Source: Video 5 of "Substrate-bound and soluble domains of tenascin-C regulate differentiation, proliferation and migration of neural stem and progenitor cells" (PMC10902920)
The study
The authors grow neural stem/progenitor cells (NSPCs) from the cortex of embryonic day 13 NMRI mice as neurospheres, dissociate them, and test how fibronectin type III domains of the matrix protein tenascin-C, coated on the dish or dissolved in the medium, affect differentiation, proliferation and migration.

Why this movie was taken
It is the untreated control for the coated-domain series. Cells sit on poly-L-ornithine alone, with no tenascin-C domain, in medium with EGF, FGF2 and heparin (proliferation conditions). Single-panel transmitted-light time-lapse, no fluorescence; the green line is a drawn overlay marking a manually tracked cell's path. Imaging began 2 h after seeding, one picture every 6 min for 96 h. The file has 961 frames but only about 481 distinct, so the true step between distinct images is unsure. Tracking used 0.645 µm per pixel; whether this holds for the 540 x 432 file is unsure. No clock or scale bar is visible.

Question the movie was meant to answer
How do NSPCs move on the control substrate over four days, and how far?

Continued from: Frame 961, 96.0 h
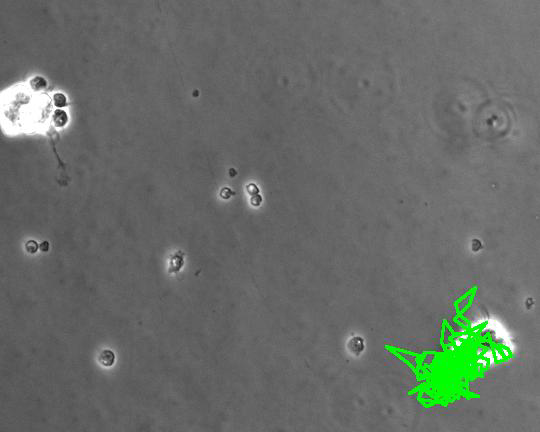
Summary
Embryonic cortical NSPCs on poly-L-ornithine are probably held mainly by charge, so their motile machinery works against weak, unstable grip while cell-cell adhesion gathers survivors together. At 0 h they are rounded singles and small groups; one single cell probably divides by 0.6-0.7 h. Living cells extend and withdraw fine protrusions, but the tracked cell stays put. Many cells die, judged by lost refractility, shrinkage and granularity: the central pair by about 2 h, the large neighbour by 4.3 h, one trio member at 5.6 h, others at 8-15 h and later. After its partner's lysis, one survivor migrates from 35 to 45 h, then rounds, blebs and collapses by 49 h. The tracked cell forms a two-ended spindle by 39 h and is joined by an arriving body at 44.2 h; more round bodies join at 56.4 h. The former trio is joined by a larger cluster at 75.0 h. Both clusters then shuttle, reshape and probably rotate. From 79.8 h the trio's cluster repeatedly swings on a stalk whose foot stands where the trio sat.

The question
Partly answered. Single cells barely travel: the tracked cell's path is a knot at 5.0 h and stays confined while it is alone, and for about twelve hours after the first cluster joins. The exception is one cell that moves about four body diameters net at 35-45 h. Large excursions begin after the second joining, at 57-65 h, when the whole cluster moves. By 96.0 h the path spans roughly seven initial cell diameters, but its end lies only about two to three from its start, so motion is long, reversing and poorly directed. Micrometre values and speeds are unsure because scale and true frame interval are uncertain. Tracked-cell identity is lost inside the cluster and early drift contributes. One field cannot represent the control: in the paper's other poly-L-ornithine control, where PBS was added, the tracked group grows into a large sphere and its path spans over three times as wide. In rat NSPCs, poly-L-ornithine raised filopodia formation and migration above poly-L-lysine and fibronectin (PMC5118728), so lively probing here fits, but weak grip remains an inference.

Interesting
First, the foot of the former trio's cluster is always found within about half a cell diameter of the same place, from 79.8 to 96.0 h, and this is where the trio sat from about 27 to 75 h. A settled trio cell may be the anchor, with the newly joined mass swinging around it and cells hauled along its process. Tethering is fairly certain; a single lasting contact, the anchor cell's identity and contraction are guesses. Labelling the trio before the merger, laser-cutting the stalk, blebbistatin, and actin and paxillin imaging would test it.

Second, both lasting survivor groups grew by capturing other cells, and the joins are seen directly. Most cells left in singles or pairs die, but contact is no guarantee: a trio member died at 5.6 h, and the tracked cell lived alone for 44 h. Contact may supply survival signals or secreted matrix, or healthier cells may simply aggregate better. Confidence is low. Comparing seeding densities, with caspase and membrane-integrity dyes, conditioned medium and cadherin blocking, would separate these.

Third, one cell migrated only after its neighbour's probable lysis at about 35 h. Losing an opposing pull might permit polarity, or released contents might stimulate movement. This is a single event, so confidence is very low. Laser-killing one partner in many pairs, compared with gently separating them, would test it.

